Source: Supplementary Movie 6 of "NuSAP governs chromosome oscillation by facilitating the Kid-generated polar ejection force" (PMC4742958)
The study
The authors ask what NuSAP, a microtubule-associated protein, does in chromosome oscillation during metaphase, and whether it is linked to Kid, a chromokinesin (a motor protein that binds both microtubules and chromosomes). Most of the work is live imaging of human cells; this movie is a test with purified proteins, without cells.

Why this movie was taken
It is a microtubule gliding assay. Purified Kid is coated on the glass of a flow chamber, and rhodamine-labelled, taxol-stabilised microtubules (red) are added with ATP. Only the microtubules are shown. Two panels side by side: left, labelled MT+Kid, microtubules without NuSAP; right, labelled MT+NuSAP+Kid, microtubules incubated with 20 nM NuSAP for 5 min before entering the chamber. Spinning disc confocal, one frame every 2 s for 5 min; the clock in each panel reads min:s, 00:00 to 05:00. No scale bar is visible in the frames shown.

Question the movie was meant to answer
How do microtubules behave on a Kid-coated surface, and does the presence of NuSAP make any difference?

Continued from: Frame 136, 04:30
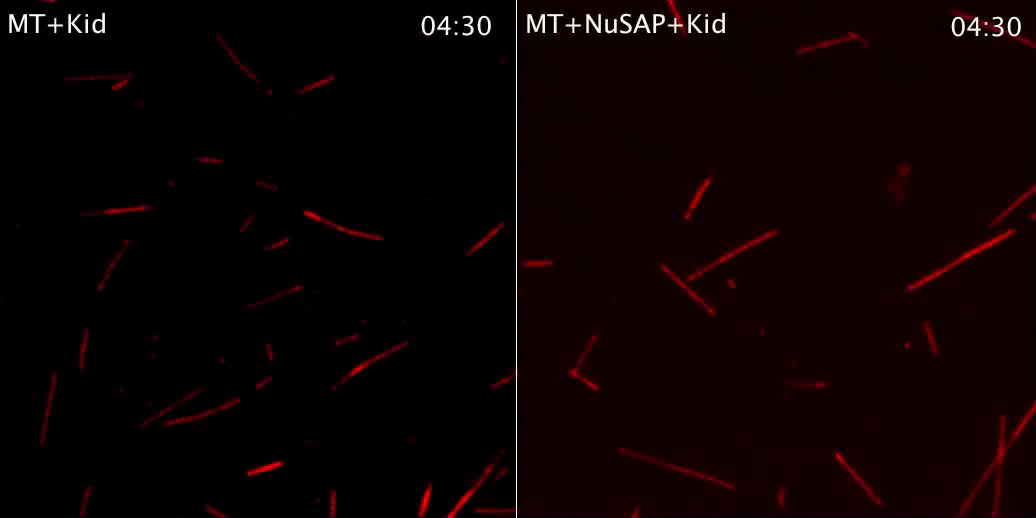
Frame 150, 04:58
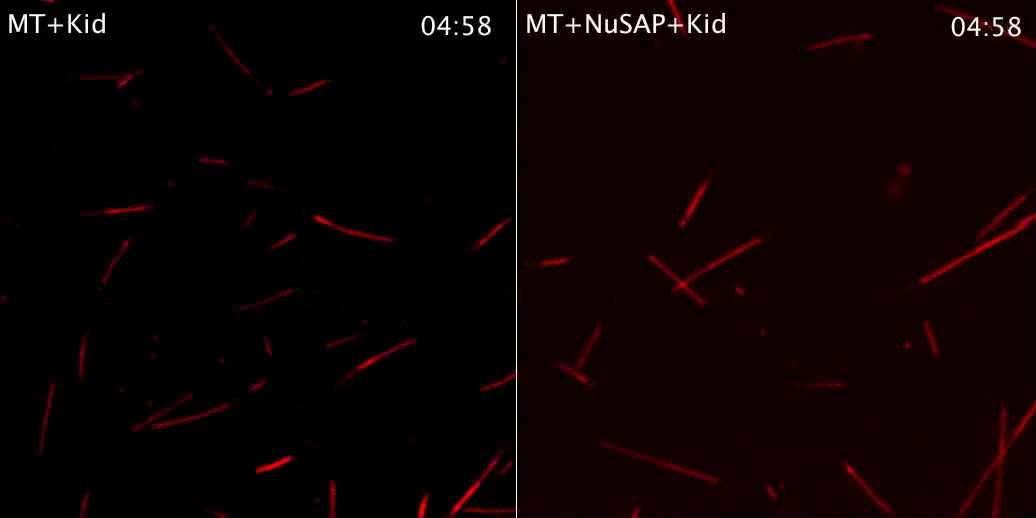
Kid is still gliding filaments in both chambers near the movie's end, and the possible test I flagged is answered: the NuSAP filament reaches its neighbour's side, and its tip crosses over, forming an X. Both filaments keep their earlier pace, so NuSAP does not lock them together strongly enough to resist Kid. The V-shaped pair also slides on: the tip of one passes behind the other at full pace, and the other's rear begins to come free, although it is still moving at about half its earlier speed. That contact may have dragged on one member, but it was not a lasting link. The edge filament that almost stopped on its crossing creeps forward again.

Near the top, the longer filament glides over the short, curled one, which is reduced to a faint stub beneath its tip. The longer one's rear keeps close to its earlier pace, so this contact did not visibly hold it.

The long bright NuSAP filament meets another that enters from the edge almost in line with it, and their ends begin to overlap. Typical mobile NuSAP filaments remain clearly faster than those without it, if the panels share a scale, with slower exceptions. NuSAP thus appears to aid Kid-driven gliding, though unequal motor density remains possible. The halted filament stays put.

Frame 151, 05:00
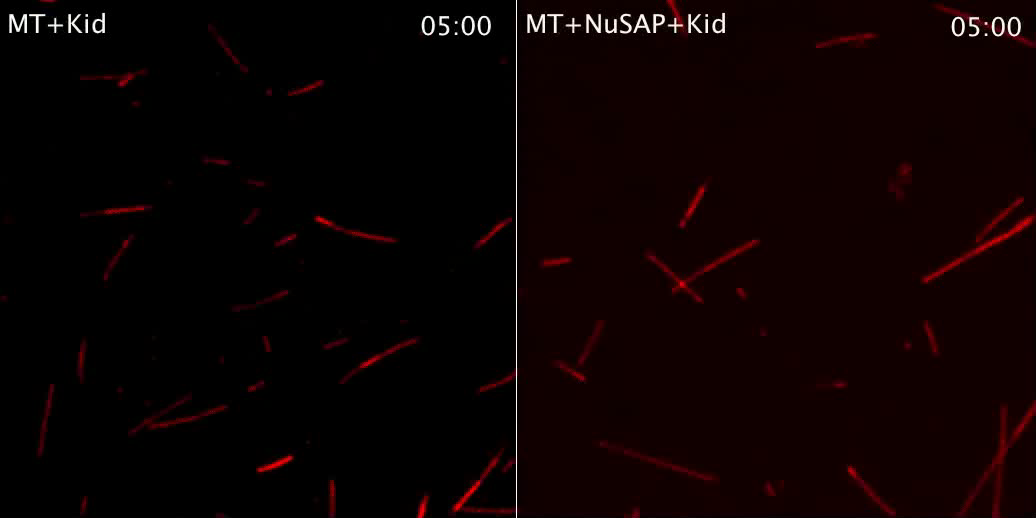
Kid is still sliding filaments in both chambers at five minutes, so ATP and active motors lasted the whole recording. The stored image is refreshed at this last step, so distances over these two seconds do not test the speed difference.

In the NuSAP chamber, both members of the X are still crossed and neither has zippered to the other. Nearby, a filament lying close beside the long bright one has been sliding the opposite way without joining it. The long bright one's tip overlaps the filament that came in from the edge, nearly parallel to it; the overlap is too recent to show whether they are linked. One faint NuSAP filament seems to lose most of its length, but the lost part was mainly a trail left from earlier images that vanishes with the refresh, so it is not depolymerisation.

Overall, the longer intervals suggest that NuSAP speeds Kid-driven gliding by about half, with overlapping ranges. Better motor engagement or stepping could explain this, but so could unequal motor density.

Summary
Surface-bound Kid held taxol-stabilised microtubules and slid them lengthwise, presumably by ATP-driven stepping. From 00:26 to 05:00 most filaments in both chambers glided fairly steadily, with a slight slowing by the end that is clearest without NuSAP. Neighbours took different, even opposite, directions while fixed spots stayed put, so each filament's polarity probably set its course, although polarity was not marked. Without NuSAP, one filament stayed stuck throughout. With NuSAP, one fully visible filament was stuck until about 01:30 and then glided off, while another glided until about 01:20 and then stopped for good.

Over the longer intervals, typical NuSAP filaments travelled about 40 to 70% farther than those without NuSAP, with some overlap. Contacts were mostly transient. The long bright NuSAP filament cleared its neighbour by 00:54, two opposing NuSAP filaments separated by 02:00, a long one left a very short one behind by 03:58, and another pair crossed into a moving X by 04:58. Without NuSAP, overlapping filaments also slid apart, giving false lengthening (00:54 to 03:28). Gliding persisted to the end, so ATP and motors were not exhausted.

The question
The movie answers this partly. It clearly shows that microtubules glide steadily on Kid and that NuSAP does not stop them; 00:00, 02:00, 03:28 and 05:00 show this best. NuSAP also appears to speed gliding, by about half: in every 30-second interval that gave enough filaments to compare, the typical NuSAP filament travelled farther. The two-second steps (such as 03:28 to 03:30) cannot test this, because the stored image is refreshed there and positions jump.

The size and cause of the effect remain uncertain, because the movie shows one field per condition, no scale bar, overlapping ranges and possibly unequal motor density. Filaments look almost equally wide in both panels, which makes a large difference in scale unlikely but does not rule out a small one. Replicate chambers and controls lacking ATP or Kid are needed.

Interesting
First, short filaments steered poorly: a very short NuSAP filament swivelled (02:00), and another turned sharply (03:28) and swung aside again (04:28). Few motors probably held them. I am moderately confident; varying Kid density and plotting turning against filament length would test it.

Second, 20 nM NuSAP did not visibly lock crossing or opposing filaments together (02:00, 03:58, 05:00), although 1 µM NuSAP bundles microtubules in solution (PMC4702128). Its links may be absent, sparse or weaker than Kid. There are two possible exceptions: one NuSAP filament fell to about half its speed when another reached its rear (04:28 to 05:00), and one that had crossed a longer filament nearly stopped after 04:00 before moving again. Local sticking could explain both, since filaments also stuck without any contact. I am fairly confident that no lasting link resisted Kid in most contacts, but not why. Labelled NuSAP, a concentration series and polarity-marked filaments would help.

Third, filaments could be released or caught during the movie. The one released at about 01:30 then moved no faster than typical filaments without NuSAP for most of the rest, so some of the spread in NuSAP speeds probably comes from local sticking as well as any uneven NuSAP binding. Confidence is low because few were followed. Imaging NuSAP and motor density along each filament's path would distinguish these.

